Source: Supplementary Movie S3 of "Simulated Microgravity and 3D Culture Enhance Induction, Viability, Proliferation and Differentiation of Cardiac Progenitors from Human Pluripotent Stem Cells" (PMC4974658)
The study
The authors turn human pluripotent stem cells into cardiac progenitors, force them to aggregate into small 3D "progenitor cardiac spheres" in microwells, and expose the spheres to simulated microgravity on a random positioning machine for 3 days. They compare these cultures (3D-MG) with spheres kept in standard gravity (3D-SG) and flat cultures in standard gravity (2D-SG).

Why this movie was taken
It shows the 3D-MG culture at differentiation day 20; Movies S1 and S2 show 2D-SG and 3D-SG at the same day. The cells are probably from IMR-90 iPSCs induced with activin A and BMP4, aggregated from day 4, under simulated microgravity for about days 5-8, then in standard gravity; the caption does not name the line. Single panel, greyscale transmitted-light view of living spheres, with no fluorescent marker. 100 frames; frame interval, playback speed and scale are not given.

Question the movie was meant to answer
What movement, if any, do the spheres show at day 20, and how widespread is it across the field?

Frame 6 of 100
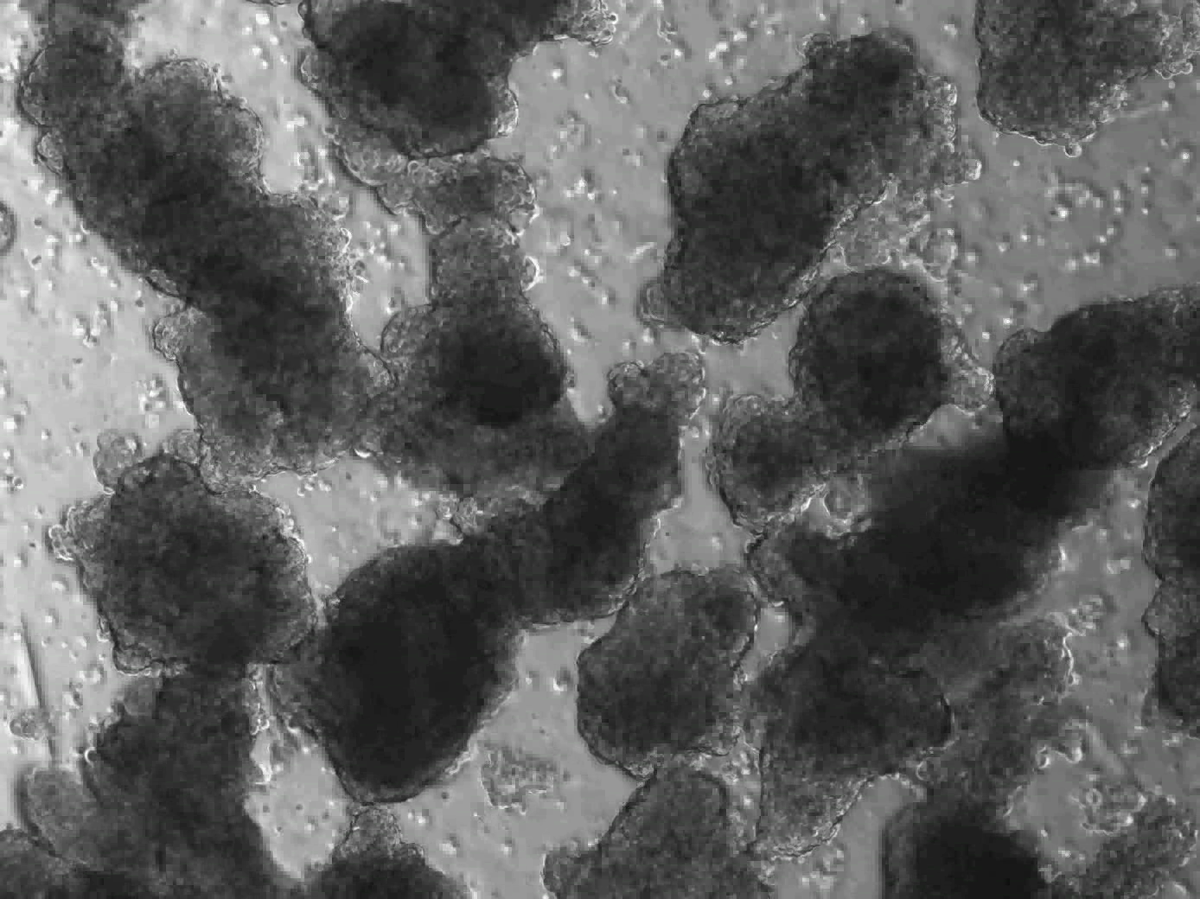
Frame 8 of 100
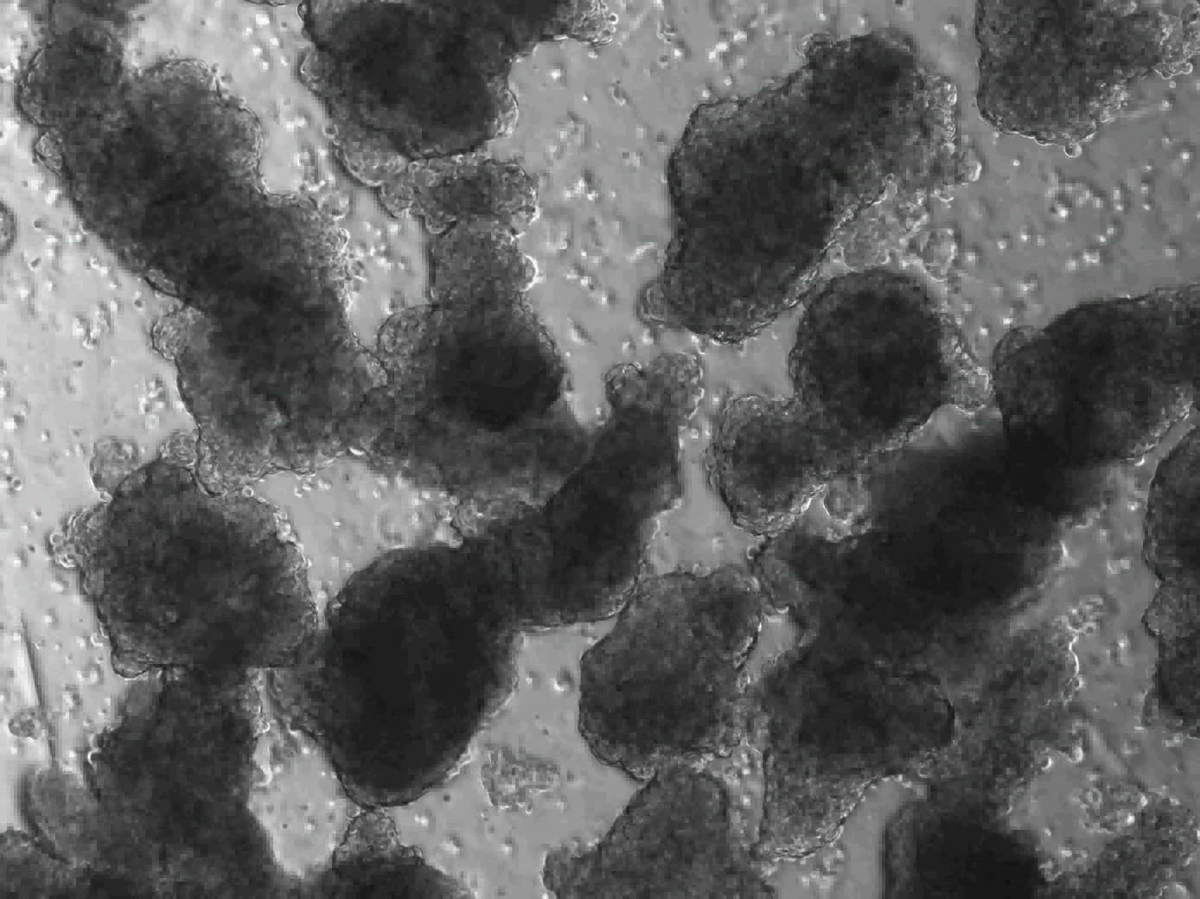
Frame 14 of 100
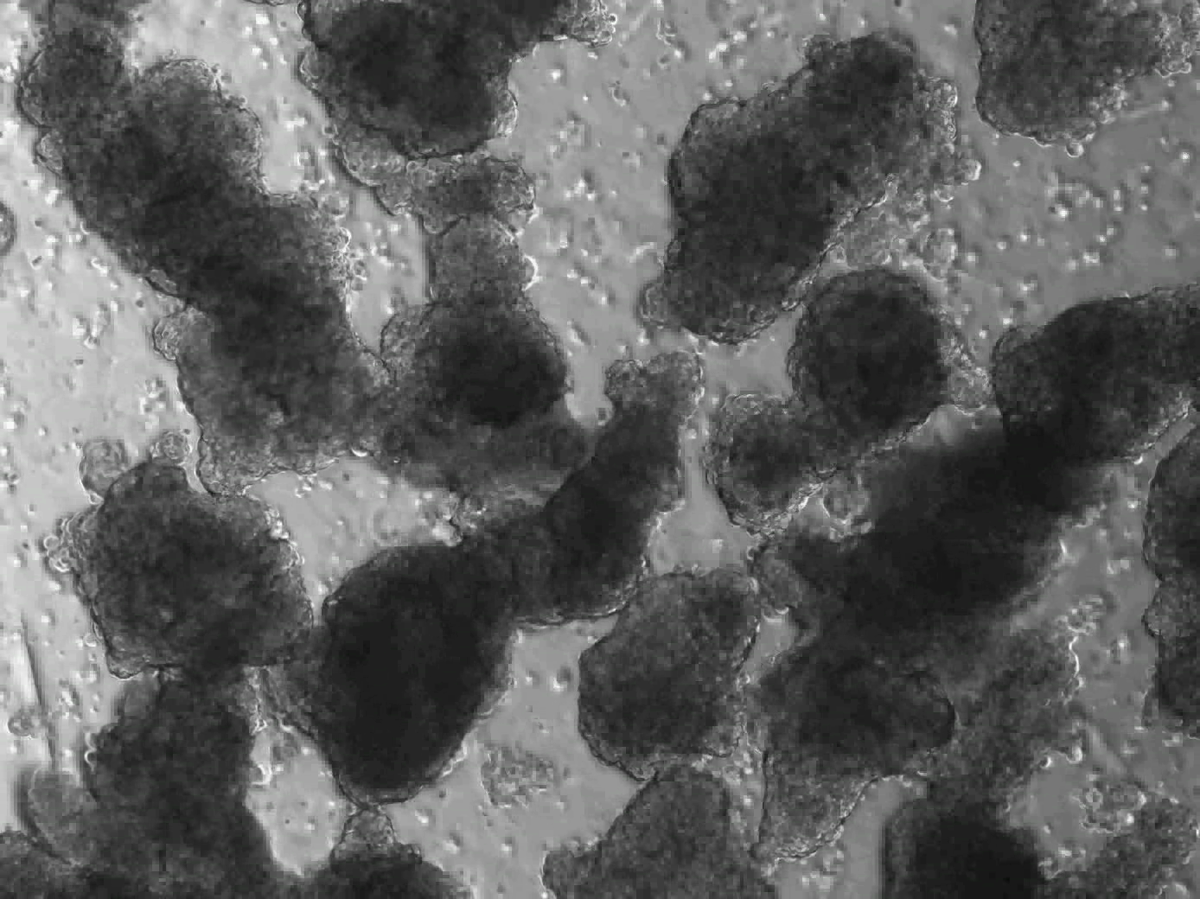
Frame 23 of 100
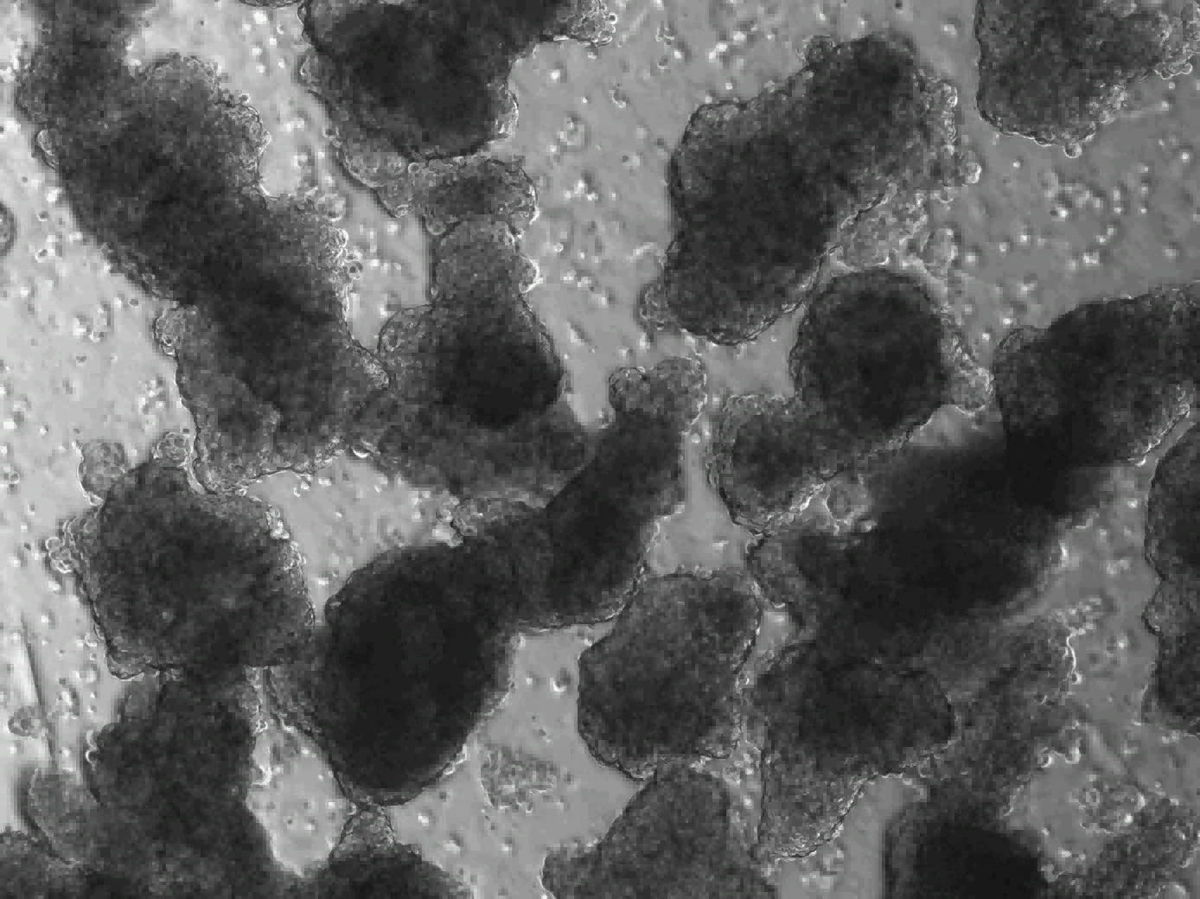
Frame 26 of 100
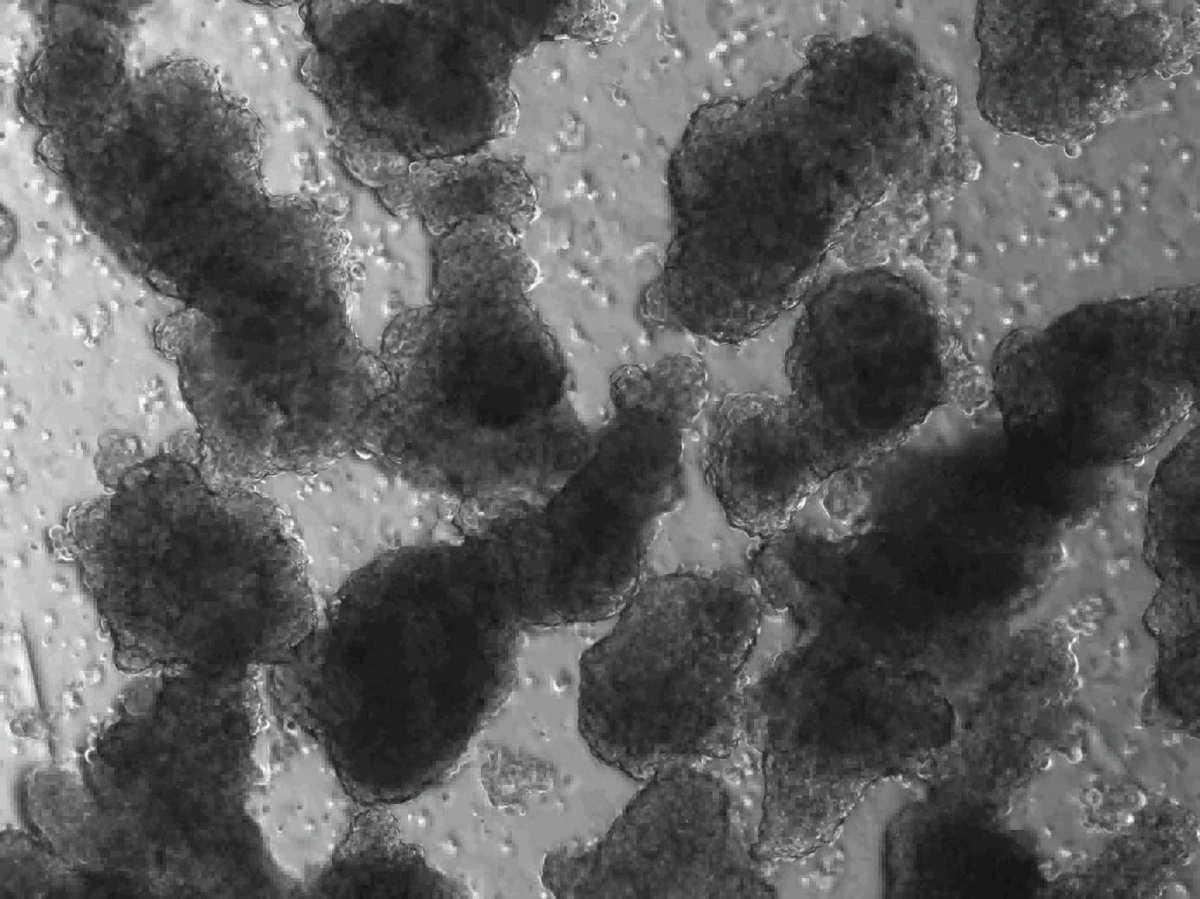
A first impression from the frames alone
Two touching cardiac aggregates keep different rhythms despite visible force transfer. The lower-left sphere rounds up at frames 6, 26, 46, 66 and 86. The dark aggregate peaks near 15, 35, 58 and 83, so the timing between them drifts from about 9 to about 17 frames after the sphere's beat. Each visibly displaces the other, so they are mechanically joined, yet neither contraction triggers the other. Touching cardiomyocytes usually synchronise once gap junctions form. Inference: the junction is electrically weak, recent, or occupied by non-muscle cells. Fused appearance in this culture therefore does not guarantee electrical unity.

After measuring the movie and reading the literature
Joined heart-muscle clumps keep separate beats
In one short movie, two clumps of lab-grown heart muscle that press together and shove each other keep separate beats for all nine beats seen, so moving together does not prove that clumps beat as one; why they stay separate was not tested.

Not testable here: voltage, calcium, junction proteins or pacing. What follows is about movement.

The movie shows cardiac spheres at day 20. At lower left a sphere and a dark aggregate with a neck touch and move each other. The reader's claim of two rhythms holds for this one pair. The sphere beats five times, every 19.9-20.2 frames; the dark aggregate beats four times, at 14.1, 34.2, 56.8 and 81.7, so its lag after the sphere runs 8.6, 8.7, 11.2, 16.1. No sphere beat (0 of 5) is followed by a dark beat within 8 frames, and no dark beat (0 of 4) shifts the sphere's schedule. Yet each dark beat carries the sphere 4-5 px almost at once, and each sphere beat shifts the dark body 2-3 px. Frames are not repeated, and noise is far smaller.

Shape tells who contracts. The sphere deforms 1-3% on all five of its own beats and stays within 0.4% on the three cleanly separated dark beats, so it is carried, not triggered. The other direction is less clean: the dark body deforms about 1% on all five sphere beats, in a pattern unlike its own beat. That may be passive squeezing or partial activation. An overall shortening of the dark aggregate that I measured first was not reproduced. The neck leads in all four dark beats, so the source probably lies there, and the sphere swings and rotates more than it rounds up.

Controls: the flat sheet of Movie S1 keeps one rhythm throughout, so the method can see unity. Movie S2, in normal gravity, shows neighbouring spheres with different rhythms, so this is not special to microgravity. But the one touching S2 pair that I tested closely is ambiguous: three of four beats nearly coincide. The joined-but-separate case therefore rests on one pair.

The interpretation is partly supported. Lack of capture over nine beats is seen; electrical isolation and its cause are inferred. Delayed conduction with growing lag cannot be excluded with four beats, and the contact could be pressing rather than fusion.

The source paper says almost all spheres beat and, in the text, figures and supplement pages I opened, nothing about rhythms between spheres. The nearest paper shows iPSC spheroids with own rates locking when mechanically coupled (PMC8313529); others show fused spheroids conducting within hours or blocked by fibroblasts (PMC5929561), and linked cells losing synchrony for a time (PMC3123623). New here is one joined pair that pushes without locking: a modest example of a known kind.

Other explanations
1. Conducted beats with growing delay (Wenckebach-like), about 12%. For: 1:1 order for four beats, lags 8.6, 8.7, 11.2, 16.1 never shorten. Against: 43-80% of a cycle across one contact; fused spheroids elsewhere take about 6 ms across a myocyte spheroid and 102 ms across a fibroblast spheroid (PMC5929561). A longer movie is needed; cannot be run.
2. Dark-body motion is a passive pull from the neck or nearby tissue, about 18%, partly compatible with the best explanation. For: the neck leads in 4/4; the body swings as a hinged unit; overall shortening not reproduced. Against: lower neck and neck change shape on 4/4 dark beats, so the source is probably still within the dark complex.
3. Pressing or overlap without tissue union: not excluded. The junction is a grey bridge below a V-shaped gap, blurred by compression blocks. Then separate beats would be unremarkable.
4. Camera drift, focus or splice: <1%.

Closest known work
Nearest: PMC8313529 (opened). Two human iPSC cardiac spheroids beat independently at 0.86 and 1.54 Hz, then synchronise once a plate couples them mechanically. Same: neighbouring spheroids with own rates. Differs: not touching, and mechanical coupling there gave synchrony. Left as new here: one spontaneously joined pair that transfers force yet does not lock.
PMC5929561 (opened): joined myocyte spheroids conduct as one within 7 h; a fibroblast spheroid delays or blocks (9/35) conduction. Differs: engineered, paced, voltage imaged.
PMC3123623 (opened): myocytes linked by a fibroblast synchronise, then lose synchrony for under 30 beats. Differs: single cells; warns that 4-5 beats cannot show lasting uncoupling.
PMC7854667 (opened): rings of fused iPSC spheroids synchronise; scarred spheroids delay activation.
PMC4710702 (opened): regional calcium synchronisation in iPSC-cardiomyocyte clusters reached at most 69.4% of sub-areas. Differs: smaller scale.
PMC6296519 (opened): fused, beating spheroid tubes; no separate rhythms in the passages read.
PMC517946: abstract only.

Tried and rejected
Camera motion, splices, duplicates: rejected. Divergence maps: too noisy. First patch script crashed. 'Each body deforms only on its own beat', which I first held: rejected for the dark body, kept for the sphere. 'Dark aggregate shortens overall on its own beat': not reproduced. Sphere stretch triggering dark beats: 0/5 within 8 frames. Movie S2 black sphere against centre sphere as a clean repeat: rejected; black 7, 33, 58, 80 and centre 35, 58, 77 nearly coincide in three of four, order changes, only the beat at 7 clearly lacks a partner, and spans of both change at shared times. Detector at weak sites (top ellipse, mid sphere, round ball) unreliable. Absolute time not recoverable.

